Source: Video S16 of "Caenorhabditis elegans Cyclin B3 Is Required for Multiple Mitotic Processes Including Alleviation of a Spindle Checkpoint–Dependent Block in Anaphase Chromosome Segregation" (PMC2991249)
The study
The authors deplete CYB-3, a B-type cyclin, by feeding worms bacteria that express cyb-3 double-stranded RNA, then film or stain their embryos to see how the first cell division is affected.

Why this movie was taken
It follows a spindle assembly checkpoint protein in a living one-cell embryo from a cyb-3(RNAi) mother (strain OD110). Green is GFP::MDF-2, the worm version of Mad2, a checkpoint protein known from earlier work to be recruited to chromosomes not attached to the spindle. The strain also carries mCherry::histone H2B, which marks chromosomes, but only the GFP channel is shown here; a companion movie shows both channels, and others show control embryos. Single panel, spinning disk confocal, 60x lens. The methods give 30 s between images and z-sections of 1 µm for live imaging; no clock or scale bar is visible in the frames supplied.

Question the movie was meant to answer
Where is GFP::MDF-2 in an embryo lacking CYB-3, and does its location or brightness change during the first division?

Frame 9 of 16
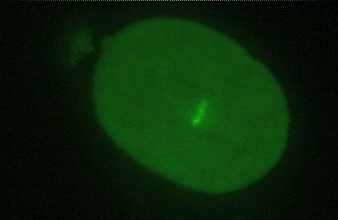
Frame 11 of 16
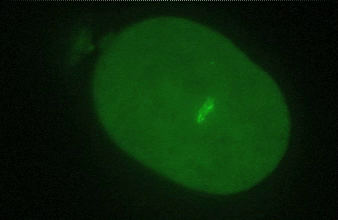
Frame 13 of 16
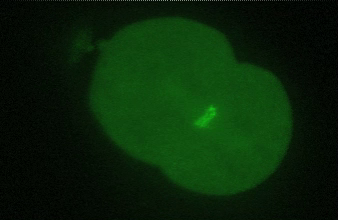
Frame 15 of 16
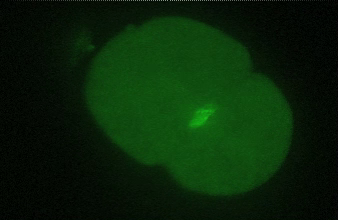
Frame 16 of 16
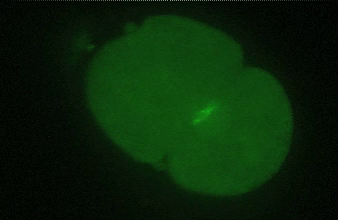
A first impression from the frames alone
The furrow forms around one undivided, MDF-2-positive mass. The frames show two-sided notches by frame 12 that sharpen into clefts by frame 16, while MDF-2 stays on one mass that never splits. The mass sits slightly posterior of the line joining the notches at first, and almost on it by frame 16. By established knowledge, furrowing needs falling CDK1 activity, whereas bound MDF-2 goes with APC/C inhibition. The inference is that cortex and cytoplasm exit mitosis while chromosomes keep a checkpoint-like state, so the signal may be too weak or too local to hold the whole large cell. Chromatin may then be cut or trapped, or the furrow may regress.

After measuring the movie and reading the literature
Cell pinches around undivided, checkpoint-marked chromosomes
In a worm embryo lacking cyclin B3, the cell starts to pinch in two while its chromosomes stay together as one plate that still carries the checkpoint protein Mad2, much as the source paper already describes.

A one-cell worm embryo normally separates its sister chromosomes before it pinches in two. In this cyb-3(RNAi) embryo the order is broken. Notches appear on both sides of the cell at frame 12 and remain through frame 16, while the chromosomes stay one plate between them. The furrow is shallow when the movie ends: the width between notches has narrowed by about a tenth. GFP::MDF-2 stays on the plate in 5 of 5 furrowing frames, at 51-53 grey levels above cytoplasm in frames 12-15 and 41 in frame 16. That last dip may be focus or the start of a loss; one frame cannot say. The plate starts slightly posterior of the notch line and crosses to slightly anterior, so the first reader's account of position is only roughly right.

The companion histone movie S17 is the same embryo and shows one mass. Two other cyb-3(RNAi) embryos, S6 and S8, also furrow around one mass, making 3 of 3 independent embryos. In control S15 chromosomes split at frame 11, before the furrow at 13, with MDF-2 near background. With MDF-1 also removed (S10), sisters separate before the furrow. The measurement therefore detects separation where it happens. MDF-2 during furrowing rests on one embryo.

What is seen is that furrowing proceeds without sister separation. The authors' genetics says that the block needs the checkpoint, although losing mdf-1 frees only part of the embryos: 5 of 14 in anaphase, 7 of 14 still in metaphase. What is untested is the cause. No movie reports CDK1, cyclin, securin or APC/C activity, so the first reader's inference that CDK1 has fallen because the signal is too weak or too local is not established. Its premise is not secure, since fission yeast can septate around unsegregated chromosomes with high CDK activity. Low CDK caused directly by losing a cyclin is at least as plausible, and is close to the authors' argument for centrosomes. MDF-2 that is bound but silent is not excluded.

None of this is new. The paper states that the furrow ingresses while chromosomes remain aligned and often cuts them, and that MDF-2 remains throughout the prolonged metaphase, defined as lasting until centrosome breakdown. Figure 5A stops at four minutes, before the furrow, so the pairing is visible only in the movies, but it follows from the text. The finding is real and already reported.

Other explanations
Rivals 1-3 are mechanisms inside the best explanation, not alternatives to the observation; none is tested here, and the remainder is unassigned.
1. Checkpoint too weak or too local to restrain the whole large cell (first reader): about 25%. For: the worm embryo checkpoint is known to be weak. Against: the block on segregation is complete in these embryos; no spatial measure exists.
2. Losing CYB-3 itself lowers CDK activity, so furrow and centrosome events no longer wait for the APC/C: about 45%. For: the authors argue this for centrosomes, from fly cyclin depletion. Against: not measured.
3. Furrowing without a fall in CDK1: about 15%. For: fission yeast lacking Slp1/Cdc20 septate around unsegregated chromosomes with high CDK activity. Against: yeast septation is controlled differently.
Rivals to the observation:
4. Sisters separate out of plane: under 5%. Against: same-embryo histone, S6 and S8 with side-on spindles, and 0 of 20 fixed embryos in anaphase.
5. Bleed-through: under 3% (control plate shows none).
6. MDF-2 bound but no longer signalling: about 15%, not excluded.

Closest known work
Nearest: PMC2991249 (source, opened): same embryo and same claims; what is left is only that MDF-2 is not plotted or quantified in the furrowing frames. PMC3411242 (passages opened): cites the prolonged checkpoint-dependent delay and studies CYB-3 dosage; no furrow in the passages read. PMC7660922 (passages opened): fly cyclin B3 activates the APC/C; says the worm arrest needs the checkpoint and the fly arrest does not. PMC9340479 (passages opened): fission yeast depleted of Slp1/Cdc20 septate around condensed unsegregated chromosomes with high CDK activity; same kind of uncoupling, other organism. PMC7098889 (passages opened): human slippage goes with loss of kinetochore MAD2, unlike here. PMC4171520 (passages opened): worm separase, loosely related.

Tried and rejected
Histone bleed-through (control plate excess about zero). Repeated frames and saturation. Out-of-plane anaphase. A fall of MDF-2 at furrow onset: none in frames 12-15; the dip at frame 16 cannot be judged because the movie ends. Plate settling on the notch line: it crosses it. S17 as a replicate: same embryo. Notch values in S17 before frame 12 were discarded because the top of the embryo is cropped. Furrow timing in S6, S8 and S10 was read by eye, not measured. Not possible here: CDK1, cyclin, securin or APC/C activity; a second GFP::MDF-2 cyb-3(RNAi) embryo; the fate of the furrow after frame 16. Searches for a separate report of Mad2 kept during furrowing in worms found none, in openly licensed titles and abstracts only.

